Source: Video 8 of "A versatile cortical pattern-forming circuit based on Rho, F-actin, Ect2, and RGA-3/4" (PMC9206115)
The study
The authors work with starfish and frog (Xenopus laevis) eggs, embryos and oocytes, and with mathematical modelling, to ask how Rho activity at the cell cortex is controlled by the Rho activator Ect2 (a GEF) and the Rho inactivator RGA-3/4 (a GAP).

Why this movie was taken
It compares immature Xenopus oocytes given different mRNAs. All express a fluorescent probe for active Rho (GFP-rGBD), shown in grey; brighter means more active Rho. Conditions: probe only (labelled Control), untagged Ect2ΔNLS (mutated so it is not imported into the nucleus), Ect2ΔNLS plus untagged wild-type RGA-3/4, and wild-type RGA-3/4 alone. The mRNAs were injected the night before imaging. The file opens on Control and ends on RGA-3/4WT; the conditions seem to be shown one after another, each labelled at the top, with the middle order presumed from the caption. Time-lapse confocal microscopy of part of the oocyte cortex, 9, 7, 10 and 9 s per frame respectively, played at 20 fps. The clock is min:s from the start of recording and appears to restart with each clip. Scale bar 50 µm.

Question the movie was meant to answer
How does active Rho at the cortex behave over space and time in each condition, and do the conditions differ?

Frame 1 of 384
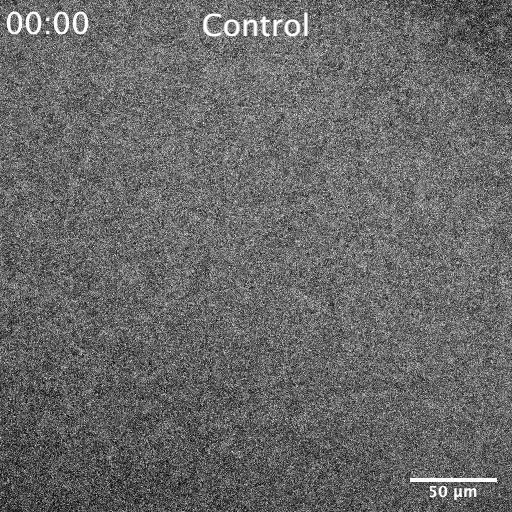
The immature frog oocyte is arrested in meiotic prophase, and its cortex, the membrane with the actomyosin layer beneath it, is resting. Rho in this layer works as a switch: GEFs such as Ect2 load it with GTP, and GAPs such as RGA-3/4 speed GTP hydrolysis and turn it off. Active Rho drives actin assembly and myosin-2 contraction. In activated eggs and early embryos of frog and starfish, Rho activity is known to travel as cortical waves, thought to arise when Rho promotes its own activation and F-actin then brings in delayed inhibition. An immature oocyte probably keeps most of its Ect2 in the large nucleus, away from the cortex, which is why the experiment uses Ect2ΔNLS. Adding activator, inhibitor or both asks whether this pair is enough to make a quiet cortex patterned.

In this control oocyte, which has only the probe, active Rho shows no organization: GFP-rGBD gives a dim, grainy, nearly even signal without patches, bands or wavefronts. Much of it is probably unbound probe and detector noise, so the frame cannot show that Rho activity is zero. The slightly darker margins probably reflect the curved oocyte leaving the focal plane. A single frame also cannot exclude slow or weak fluctuations.

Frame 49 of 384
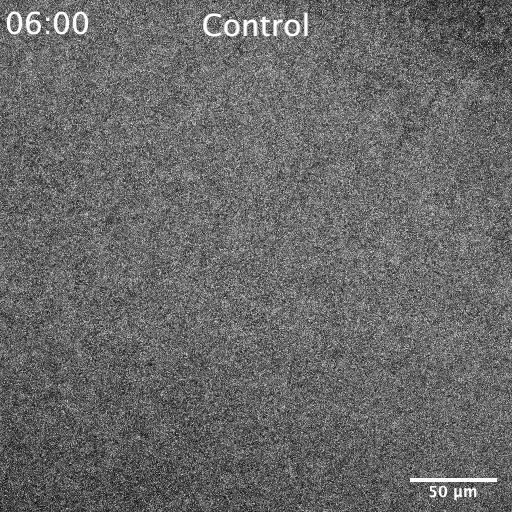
The control cortex stays quiescent: over six minutes active Rho does not visibly rise, fall or organize, and GFP-rGBD keeps the same dim, nearly even signal with no patch that persists or travels. This adds time to the first note's single snapshot. Cortical Rho waves in activated frog eggs and embryos typically recur within a minute or two, so several cycles of comparable strength should have shown up here. Fluctuations too weak to rise above the noise remain possible.

The resting oocyte probably has too little GEF activity at its cortex for Rho's self-activation to outrun its inactivation, so small chance increases die out instead of spreading. The control cannot say whether scarce activator or strong inhibition sets that limit. It does show that expressing the probe and imaging the cell do not by themselves provoke visible Rho patterns, which makes it a usable baseline for the Ect2ΔNLS and RGA-3/4 oocytes.

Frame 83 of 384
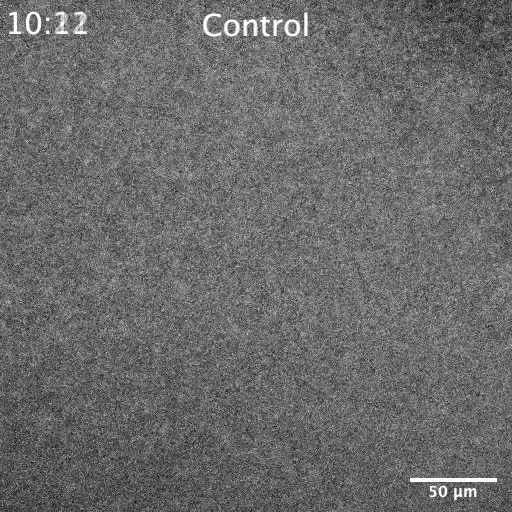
The control cortex is still at rest after a little over ten minutes: active Rho stays low and unpatterned, and GFP-rGBD shows no patch, band or front that lasts or travels. The slightly finer grain is not a fall in Rho activity, because neighbouring time points are blended here (the clock digits overlap), which averages out noise.

The longer record makes a slow rhythm, with a period of several minutes, less likely, and the level shows no clear drift, so this looks like a stable low state rather than a pause between bursts. Basal GEF and GAP activity are probably balanced, with Rho turning over below the level where its self-activation would take hold. The movie does not measure that turnover, and a cortex with almost no Rho cycling would look the same.

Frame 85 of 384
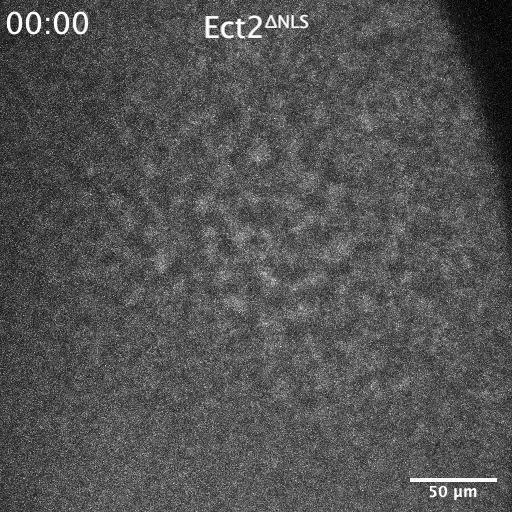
This is a different oocyte, one that makes Ect2ΔNLS, and its cortex already has unevenly distributed active Rho when recording starts. GFP-rGBD is enriched in weak, irregular patches, mostly about 5 to 12 µm across, with dimmer gaps between them, unlike the even control. Ect2 kept out of the nucleus can probably reach the membrane, where the extra GEF lets small rises in Rho activity amplify locally. The oocyte's own GAPs and other inhibition probably keep the patches from merging.

Because the mRNA was injected the night before, this is an established state, and its onset was not filmed. One time point cannot show whether the patches are fixed, flickering or parts of waves, and a fixed unevenness of the cortex could contribute. They fade toward parts of the field probably because the curved cortex leaves focus there. Overall brightness may not be comparable between clips, so the pattern is the safer evidence.

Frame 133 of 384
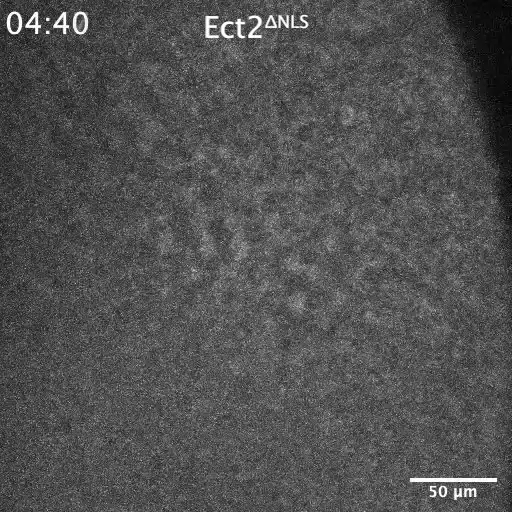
The Ect2ΔNLS oocyte switches Rho on and off locally and rhythmically. Within about 45 s most GFP-rGBD patches go dark and the gaps between them light up; at about 85 to 90 s much of the earlier arrangement returns. Short, roughly parallel bands reappear at nearly the same place at about 0:20, 1:45 and 3:10. A purely fixed cortical unevenness would not alternate like this, although some lasting local bias could help decide where patches return.

Extra GEF therefore seems to make the cortex oscillate or become excitable. Rho probably amplifies its own activation, perhaps by recruiting Ect2, until delayed inhibition, possibly through F-actin and the oocyte's own RGA-3/4, ends each burst. That inhibition already returns with a regular delay here, but neighbouring patches stay poorly coordinated: some drift only 2 to 4 µm in about 17 s, like short wavelets, and no long front crosses the cortex. Limited inhibition could explain the weakness, though this clip does not test that. Patch contrast falls gradually by roughly a fifth over this interval; as the oocyte also shifts slightly and the field dims, focus could contribute, so a real decline in Rho activity is not proven.

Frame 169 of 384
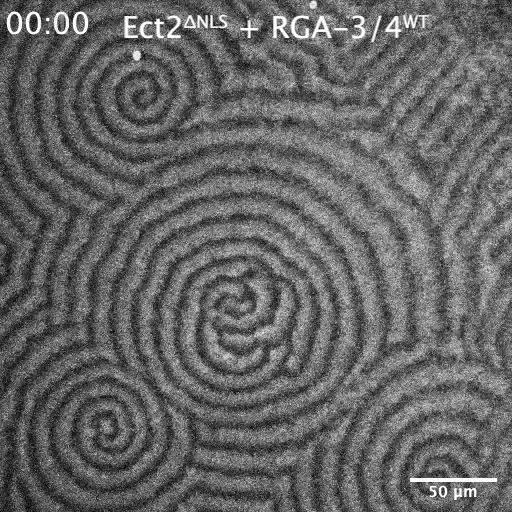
The Ect2ΔNLS oocyte kept forming weak, short-lived patches of active Rho to the end of its clip at about 8 min, but they had become fainter, about a third lower in contrast than at the start, and no longer returned on a clear common beat. The rhythm was probably waning, although a small shift of the oocyte out of focus could contribute.

The next oocyte also makes RGA-3/4, and its cortex is already highly ordered at time zero. Active Rho forms continuous bands about 13 µm apart, coiled into spirals around at least four centres, with low-Rho troughs nearly as wide as the bands. Adding the inactivator has thus not silenced Rho; with Ect2 present, it accompanies far stronger patterning. RGA-3/4 probably supplies the delayed inhibition, perhaps recruited by Rho-induced F-actin, that clears Rho behind each front and leaves the cortex briefly refractory. A broken front would then curl around its free end into a spiral, and the broken bands in the central core fit this. Sharp kinks where neighbouring sets meet suggest that colliding waves annihilate, but one time point shows neither motion nor direction.

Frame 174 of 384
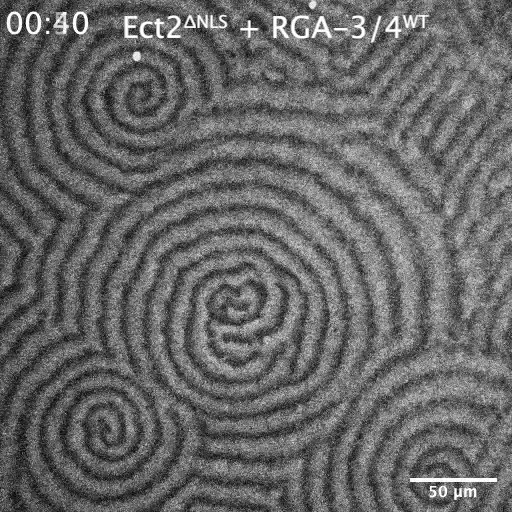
The oocyte making both Ect2ΔNLS and RGA-3/4 is sending travelling waves of Rho activity out from its spiral cores. Over about 40 s, the GFP-rGBD bands around the central core move outward about 5 to 6 µm, or 0.13 to 0.14 µm/s. With 13 µm spacing, each patch of cortex should fire about every 1.5 min, although a full cycle has not yet been shown.

The small spiral centres stay nearly in place while their inner arms change orientation, as expected if each front's free end turns around a core and acts as a pacemaker. In the central core, the broken bands exchange connections as successive fronts pass: some short pieces join while other ends stay free, so nothing yet shows that the core is becoming smoother. Several free wave ends probably share this source. Sets of waves from different cores still meet at kinked seams without crossing, supporting mutual annihilation: each front would run into cortex the other has just left refractory. The movement is probably successive Rho activation and inactivation rather than cortical flow, but RGA-3/4 and F-actin are not imaged, so their place in the cycle remains inferred.

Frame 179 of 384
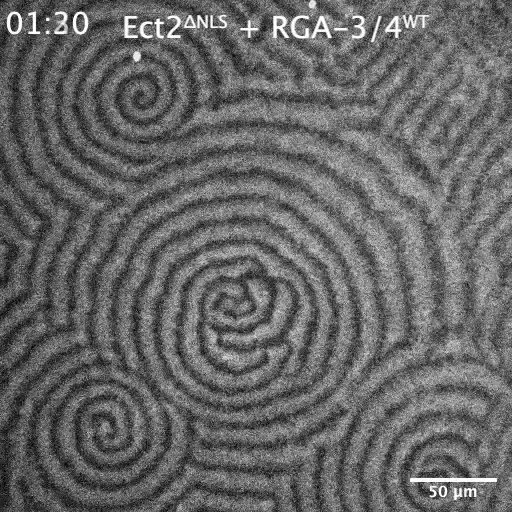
The Ect2ΔNLS plus RGA-3/4 oocyte keeps its Rho waves running at a steady pace. Fronts around the central core advance another 5 to 6 µm in about 40 s, about 0.14 µm/s, without a visible pause or burst. Added to the earlier movement, this carries them nearly one full spacing, supporting the cycle of about 1.5 min. Rho inactivation behind each front probably leaves enough time for the cortex to recover before the next one.

The smoother upper and lower spirals keep their centres nearly in place as their inner arms reorient, so they appear to act as stable pacemakers. The central core stays irregular: troughs of low Rho activity join and reshape, but broken bands remain, probably because several free wave ends compete there. Even so, it feeds regular rings outward. Kinked seams between neighbouring wave sets persist near their earlier positions, still consistent with mutual annihilation.

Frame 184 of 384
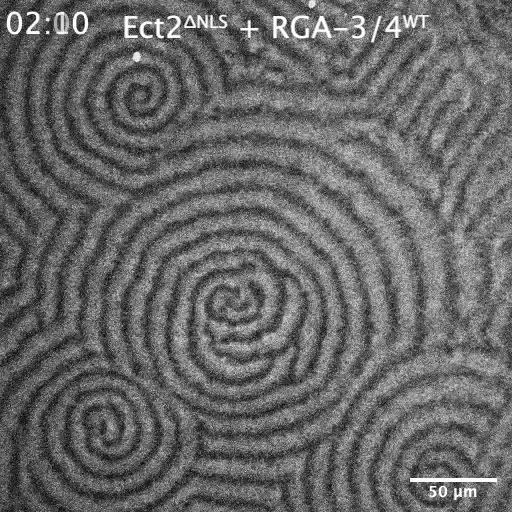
The oocyte's cortex has now been through at least one full cycle of Rho activation and inactivation. The fronts around the central core move outward another 6 µm or so in about 40 s, bringing the total since the clip began to about 17 µm, more than one 13 µm spacing. The period of roughly 1.5 min that I inferred earlier is therefore supported directly, and the oscillator shows no sign of running down.

Low-Rho troughs occupy a little under half of each cycle, about 5 to 6 µm across the ring pattern, so Rho at any one spot stays low for roughly 40 s and high for roughly 50 s. Switching off is therefore not a brief interruption: inactivation and recovery, probably through RGA-3/4, take almost as long as the active phase. Probe response and contrast limit how exactly these times can be read.

In the central core, a curl in the upper part re-forms about a cycle after time zero while the bands below it stay broken, so the core nearly repeats its pattern with each turn rather than clearly reorganizing. The neighbouring spirals and kinked seams persist.

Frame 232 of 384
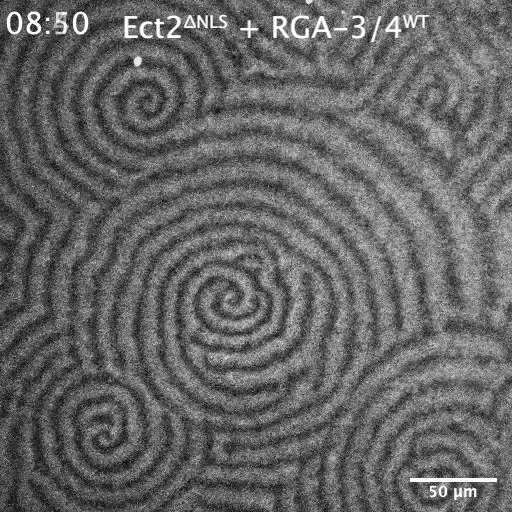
The Ect2ΔNLS plus RGA-3/4 oocyte keeps its oscillator running while its central source becomes more ordered. Over nearly seven minutes, the curl in the upper part of the core gathers two to three turns around it, though its innermost part still changes between an open curl and a closed loop. The bands below become smoother arcs, leaving a broken patch mainly along the core's upper side. One pacemaker is probably gaining ground, but other free ends persist.

The seams between sources are not fixed. Fronts from the main source reach roughly 10 to 15 µm farther to the left, but at the lower right they lose ground to the neighbouring spiral, whose territory grows by about a fifth. That neighbour fires about every 84 to 86 s, against 92 to 95 s for the rings it meets; in other excitable media, faster sources push collision lines toward slower ones, which fits here.

Rate alone does not decide: the disordered upper right bands, where a small curl emerges, fire fastest of all, about every 75 s, without clearly expanding. Spacing around the core remains near 13 µm, so Rho activation and inactivation are sustained, for four or five cycles.

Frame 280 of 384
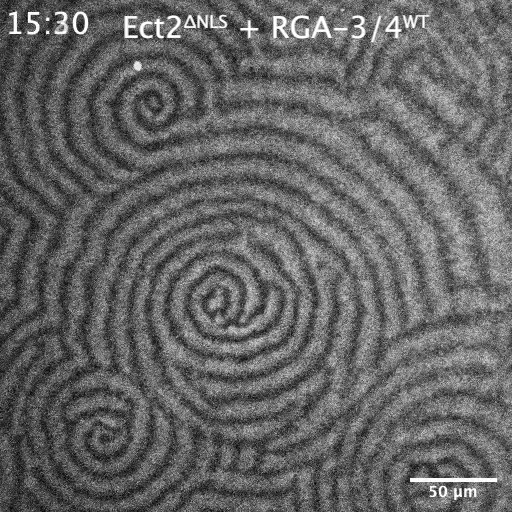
The Ect2ΔNLS plus RGA-3/4 oocyte keeps its Rho oscillator running, but the cortex is reorganizing around its main source. Its core shifts about 10 µm to the left and changes between a simple curl, an elongated loop and, by the end, a tight centre with several arms merging on its right side, probably because competing free ends persist near the centre. Rings farther out nonetheless become more continuous, and the broken bands below the core largely smooth into arcs.

The small upper right curl does not become a stable pacemaker; by the end, mostly parallel bands occupy that area. There the cycle lengthens from about 80 s to more than 100 s as fronts from the main source arrive, so the lost pattern had been faster, not slower, than its replacement. Its own activity probably became too weak or too broken to hold the area. The left spirals barely move.

Spacing stays near 12 to 13 µm close to the central source but is about 16 µm toward the upper right, where each spot fires about every 103 s against 92 s near the core. Waves travel somewhat faster there, about 0.16 µm/s against 0.14, perhaps because local Rho excitability differs. The sustained contrast argues against exhaustion of the activator–inhibitor cycle.

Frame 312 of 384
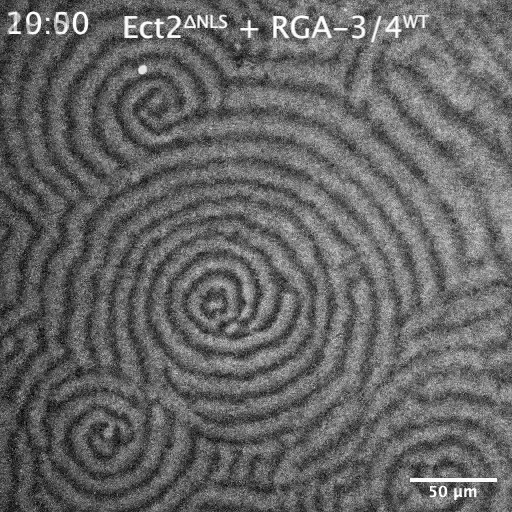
The Ect2ΔNLS plus RGA-3/4 oocyte sustains its Rho waves to nearly 20 minutes, about three more cycles at the earlier period, as the main source spreads over more cortex. Toward the upper right, differently oriented bands still present at the start give way within two to three minutes to long diagonal fronts continuous with its rings. As they do, the far corner slows from about 90 s to nearly 110 s per cycle. Regular fronts therefore replace a quicker but disorganized pattern, probably because that pattern no longer sustains free ends able to restart it. The lower right spiral, now firing at nearly the same 93 to 95 s as the rings beside it, also loses ground.

Spacing toward the upper right is about 15 to 18 µm, against about 13 µm near the core. Fronts also pass less often there, every 100 to 110 s against about 93 s, so some are probably lost at forks and breaks on the way, and those that pass travel a little faster.

The main core now holds within a few micrometres, with several arms still merging on its right side. A bright particle near the upper left spiral drifts only about 3 µm. If it marks the cortex, flow is roughly tenfold slower than the waves, supporting successive Rho activation rather than transport.

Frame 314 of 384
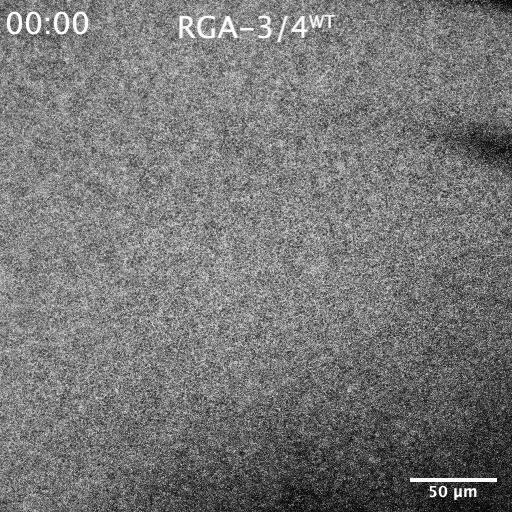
This is a different oocyte, one that makes RGA-3/4 without added Ect2ΔNLS, and its cortex is quiet at time zero. GFP-rGBD gives a grainy, nearly even signal with no patches, bands or spirals, much like the probe-only control. The previous oocyte, making both proteins, kept its waves to the end of its clip at 20 minutes, so their absence here reflects a different condition, not waves dying out.

RGA-3/4 can end a burst of Rho activity, but it probably cannot start one. With most of the oocyte's own Ect2 presumably held in the nucleus, too little Rho is loaded with GTP for self-activation to take hold, and extra GAP should raise that threshold further. Ordered waves therefore seem to need both proteins.

Noise, unbound probe and different display levels prevent judging whether Rho activity is below control. The dark streaks and lower corner are probably folds or cortex out of focus. One time point cannot exclude slow or weak fluctuations.

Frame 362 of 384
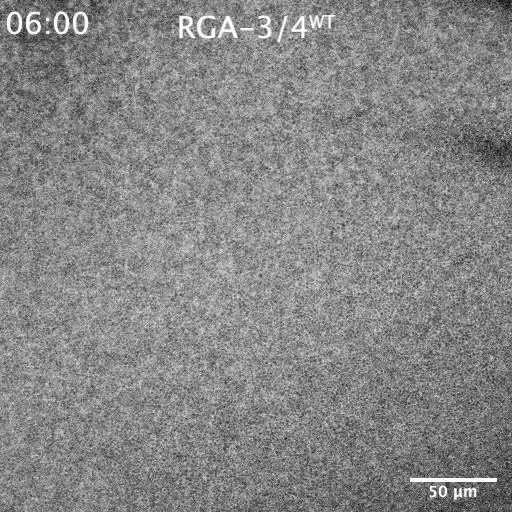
The oocyte making RGA-3/4 alone stays quiescent: over six minutes active Rho forms no patch, band or front, and GFP-rGBD remains grainy and unpatterned. At the 1.5 min period of the oocyte making both proteins, about four cycles would have fitted here, so the single time point I cautioned about did not just catch a pause.

The lower right cortex brightens gradually and smoothly while the upper left dims slightly. This is probably the curved surface settling through the focal plane, since Rho activation would be expected to make local patches or a moving edge.

Extra inhibitor therefore does not visibly pattern Rho by itself, which argues against RGA-3/4 driving the spirals independently of Ect2. It probably acts only on Rho that a GEF has already loaded, shaping bursts it cannot start. Because the control is equally quiet, the clip cannot show how far RGA-3/4 lowers basal Rho activity, or confirm how much was expressed.

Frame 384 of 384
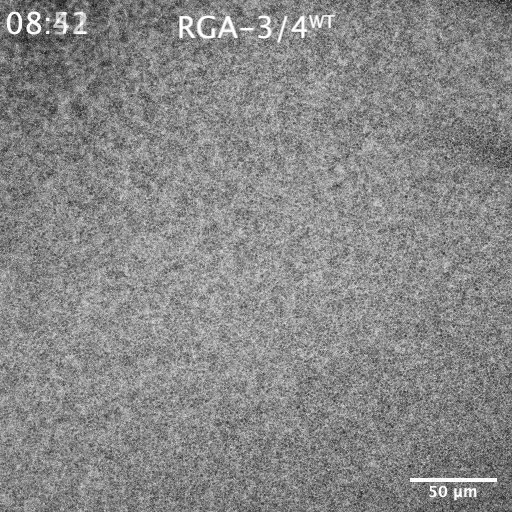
The oocyte making RGA-3/4 alone stays quiescent to the end of its clip: over nearly three more minutes, active Rho forms no patch or front that persists or travels. The record now covers almost nine minutes, close to six cycles at the period of the oocyte making both proteins. The lower right keeps brightening slightly while the upper left dims and turns mottled, which fits my focus explanation. The mottling is probably cytoplasm just beneath the cortex, where granules exclude probe, rather than Rho flicker.

Across the four oocytes, Rho is unpatterned without added Ect2ΔNLS, forms weak patches that recur for a few cycles about every 85 to 90 s with it, and forms sustained spirals at a similar rhythm only when RGA-3/4 is added too. Ect2 probably makes the cortex excitable; RGA-3/4 seems to strengthen and coordinate a cycle the oocyte can already run, by resetting Rho strongly enough for fronts to propagate. The movie shows one oocyte per condition and no protein levels or F-actin, so dose effects and the feedback route remain inferred.

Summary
Rho at the oocyte cortex is switched on by GEFs such as Ect2 and off by GAPs such as RGA-3/4. Waves need fast self-amplified activation followed by delayed inactivation. With probe only, active Rho stayed low and unpatterned for just over 10 min. With Ect2ΔNLS, it formed weak patches and short bands that recurred about every 85 to 90 s for the first few cycles, then faded to irregular flicker by 8 min, with focus possibly contributing; the extra GEF probably makes the cortex excitable. With RGA-3/4 added as well, the cortex was already filled with spiral waves at time zero. Fronts about 13 µm apart moved outward at about 0.14 µm/s, so each spot fired about every 1.5 min. The waves lasted to nearly 20 min, while the main core reorganized, seams shifted in both directions, and its fronts finally took over the upper right. RGA-3/4 probably clears Rho behind each front, possibly recruited through F-actin, which was not imaged here; in a companion recording from the study, F-actin bands trail active Rho. With RGA-3/4 alone, the cortex stayed quiet for almost 9 min, and immature frog oocytes normally lack cortical excitability (PMC10918254).

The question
The conditions clearly differ in these oocytes. Active Rho is unpatterned in the control (frames 1–83) and with RGA-3/4 alone (frames 314–384), pulses in weak, poorly coordinated patches with Ect2ΔNLS (frames 85–167), and forms sustained, travelling spirals with both proteins (frames 169–312; motion is clearest in 169–184). Added activator is therefore needed for visible patterning here, and added inhibitor accompanies strong order rather than silence. In a companion movie, neither GAP-dead RGA-3/4 nor p190RhoGAP gives strong waves with Ect2ΔNLS, so RGA-3/4's own GAP activity probably matters. The movie answers the descriptive question clearly, but the mechanism only partly: it shows one oocyte per condition, unknown protein levels, no wave onset, and no F-actin, Ect2 or RGA-3/4 localization. Absolute Rho levels cannot be compared safely between clips.

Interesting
1. Ect2ΔNLS alone already pulses about every 85 to 90 s (compare frames 88, 103 and 118), close to the roughly 92 s cycle with RGA-3/4 added. Added RGA-3/4 may strengthen and coordinate a cycle whose timing the oocyte already sets. Moderate confidence, because each condition is one oocyte. Test: vary RGA-3/4 dose at fixed Ect2ΔNLS in sibling oocytes and measure period, amplitude and coherence.

2. The upper right cortex starts as the fastest region, about 73 to 75 s per cycle, yet fronts arriving every 100 to 110 s replace its pattern (frames 232–312). The lower right spiral instead gains ground while faster and loses it once it slows. Speed of firing alone may not decide which source wins; coherence may matter too. The periods are measured; the cause is a guess. Test: locally disrupt one core, for example by activating a Rho inhibitor with light, and follow neighbouring periods.

3. Waves persist for nearly 20 min in a prophase-arrested oocyte, and spacing widens to 15–18 µm toward the upper right, where fronts are both rarer and somewhat faster. Waves may need no cell-cycle progression, and excitability may vary across the cortex. Persistence is clear; the cause of spacing is uncertain. Test: add progesterone during imaging, and map wave speed against F-actin and animal–vegetal position.

